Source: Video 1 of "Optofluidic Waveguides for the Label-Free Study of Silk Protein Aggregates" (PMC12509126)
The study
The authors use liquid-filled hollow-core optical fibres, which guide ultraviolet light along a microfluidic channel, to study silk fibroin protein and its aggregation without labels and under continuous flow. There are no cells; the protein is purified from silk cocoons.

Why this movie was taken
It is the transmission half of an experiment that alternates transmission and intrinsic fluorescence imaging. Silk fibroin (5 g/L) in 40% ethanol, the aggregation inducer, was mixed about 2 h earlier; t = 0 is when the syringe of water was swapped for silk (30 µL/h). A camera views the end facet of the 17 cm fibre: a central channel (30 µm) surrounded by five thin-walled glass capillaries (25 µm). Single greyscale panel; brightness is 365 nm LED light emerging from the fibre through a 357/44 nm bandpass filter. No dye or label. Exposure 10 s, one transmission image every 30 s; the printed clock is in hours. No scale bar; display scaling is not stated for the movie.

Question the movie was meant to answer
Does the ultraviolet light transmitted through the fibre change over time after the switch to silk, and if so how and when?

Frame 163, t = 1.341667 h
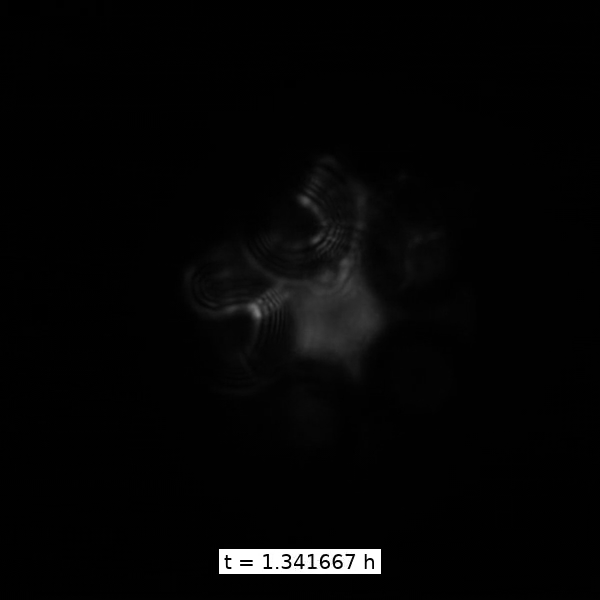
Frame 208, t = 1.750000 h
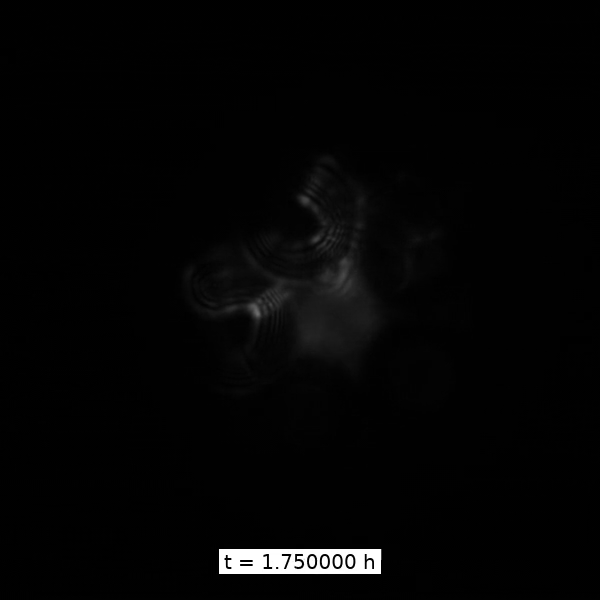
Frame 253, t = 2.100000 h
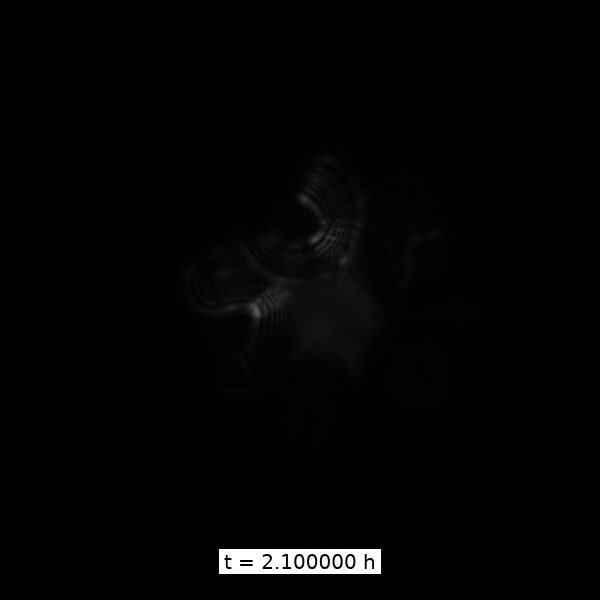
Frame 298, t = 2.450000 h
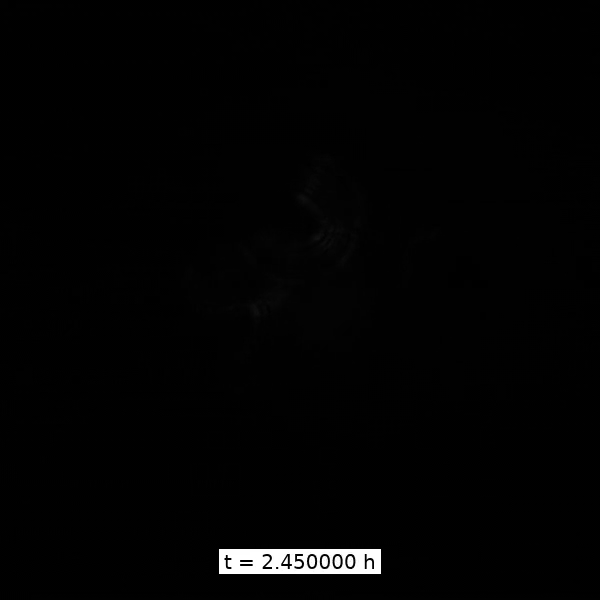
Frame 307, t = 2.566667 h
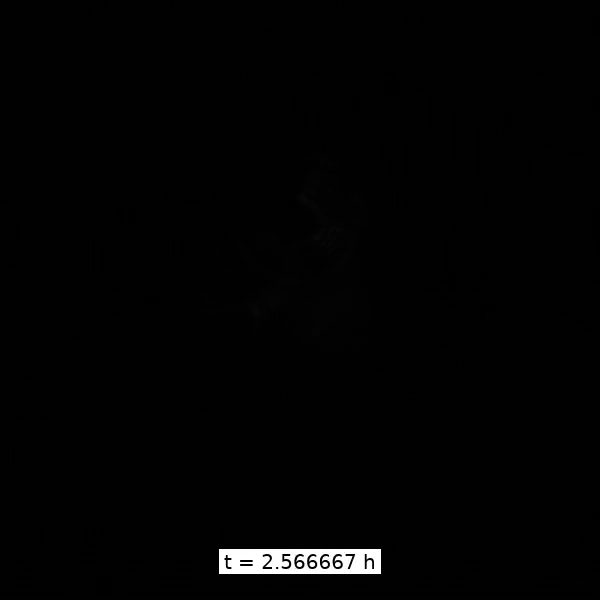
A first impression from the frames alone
Abrupt second regime after 2.1 h: core collapses and the previously stable fringes fail with it. Seen: fringes stay sharp and bright through 2.1-2.16 h while the core fades, then between 2.16 and 2.275 h the core almost vanishes and both fringe systems drop together, fading in place to near black by 2.57 h. This is much faster than the earlier decline. Inference: a new process begins, such as gelation or clogging that holds turbid silk in the fibre, fouling of the input end, or silk coating or filling the capillaries. A stalled gel would also suit the nearly constant core fluorescence given in the notes. A lamp or coupling failure remains possible because all light paths fall together.

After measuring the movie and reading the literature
UV dimming in silk-filled fibre speeds up abruptly
In this one recorded run, about two hours into the movie the ultraviolet light crossing a silk-filled glass fibre begins to die away several times faster, just as the silk's own glow, lit by a different lamp, stops rising and starts to fall; a failing lamp alone does not explain this, but what changed inside the fibre was not tested.

This is one run, with no replicate, water-only control, flow record, lamp log or electron microscopy. What follows can show that a change happened, not what caused it.

The fibre carries ultraviolet light 17 cm through flowing silk; silk enters at the camera end and leaves where the light enters. The change of regime is real. Of 93 bright blocks, all steepen at least twofold and 87 break at 2.00-2.25 h; a break beats a smooth parabola in 71. Neighbouring blocks share light, so this is spatial consistency, not replication. The clearest case is the fringes around the uppermost capillary: 0.39 per hour until 2.18 h, then 5.1; the left fringes go from 0.77 to 5.4 at 2.13 h. The core also steepens near 2.10 h, but was already falling and its break is marginal under other floor choices; two capillaries are ambiguous. The pattern fades in place. Display clipping deepens the final black.

The first reader left lamp failure open. Fluorescence excited from the side by a separate 275 nm source stops rising and begins to fall in 7 of 7 regions at 2.10-2.20 h, which a fault in the 365 nm lamp or its coupling would not do. The lamp-stability figure covers only about 130 minutes. Loss at the camera end is unlikely, since core fluorescence keeps about 90% while core transmission loses about 90%. The two channels agree in onset but not in frame-to-frame detail.

The loss therefore probably lies along the fibre. That silk became strongly scattering, in the liquid or on the glass, is inference, about 65%. A solvent or index effect on guidance is the main rival. Clogging cannot be judged; the first deposit seen at the facet comes at about 4.08 h, after the collapse. The loss grows roughly ten times faster than the cuvette curve scaled for concentration, a rough comparison that counts against simple cuvette kinetics.

The source paper plots the event: in Figure 5c transmission steepens where the infiltration box ends and fluorescence peaks. The text reads this as filling then aggregation without discussing the suddenness or the wall light. Figure and movie clocks seem to differ by about 0.5 h, so the collapse may be 1.65 h after the swap.

A slow turbidity rise followed by a surge is known for bulk silk gelation (PMC12873384). What remains new is small: the timing across regions and the test against lamp failure. Repeating at another mixture age with the same pumped volume, pressure logged, would separate aggregation from filling or clogging.

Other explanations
- Composition or index change altering guidance (40% ethanol, late displacement of trapped water, silk film): about 15%. For: guidance depends on sample index and wall thickness. Against: silk, and presumably its solvent, enters from about 0.75 h. Not testable here.
- Other, including handling or a flow change: about 10%.
- Fouling of the light-input end alone: about 4%. It is the silk outflow end, so it could contribute; it would not turn the side-excited fluorescence.
- 365 nm lamp or coupling failure alone: about 3%. Against: fluorescence turns too (7 of 7 regions). Fig. S4 shows a steady lamp, but only for about 130 min, so it does not cover the whole run, and no lamp log exists.
- Camera, window or output-facet loss: about 2%. Core fluorescence keeps about 90%, image registered.
- Independent 275 nm lamp fall plus a transmission loss: about 1%. Jacket glow 24.8 to 24.4.
- Clogging with stalled flow (a version of the main reading): fits the end of the fluorescence rise, but near-constant core fluorescence also fits continued flow. Cannot tell.
- Display clipping: exaggerates the final black. The fringe break survives all three floor choices; the core break becomes marginal.

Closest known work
- PMC12509126 (source, opened; nearest): same data. Plots the break; attributes the overall fall to aggregation and the fluorescence rise to filling. Left as new: only the region-by-region timing (wall-guided light failing with the core) and the two-channel test against lamp failure.
- PMC12873384 (opened, passages; nearest independent): bulk silk gelation by acid, slow turbidity rise then a surge at network assembly (about 180-300 min); methanol drives rapid aggregation. Differs: no flow or waveguide.
- PMC10091410 (opened, passages): sigmoidal silk assembly with secondary nucleation; shear shortens the lag. Differs: no fibre; ethanol condition not found in passages read.
- PMC5855990 (opened, passages): UV absorption in water-filled antiresonant fibre; liquid exchange in seconds to minutes.
- PMC10334427 (opened, passages): reactions in hollow-core fibre; no fouling collapse in passages read.
- Heck 2022 (cited in SI) did not appear in the search; not read.

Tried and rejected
- Smooth acceleration instead of a break: rejected for the fringes under three floors; not rejected for the lower-right capillary (parabola slightly better) or against a cubic for lower-right and bottom; marginal for the core with other floors.
- Detailed tracking of the two channels: not supported (increment r 0.76 to -0.39).
- Drift or defocus: 0.3 px or less.
- Lamp or coupling as sole cause: rejected by the fluorescence turn.
- Visible facet clog as trigger: first seen about 4.08 h, too late.
- Fig. 5b '2 h' panel for the clock: altered scaling, not used.

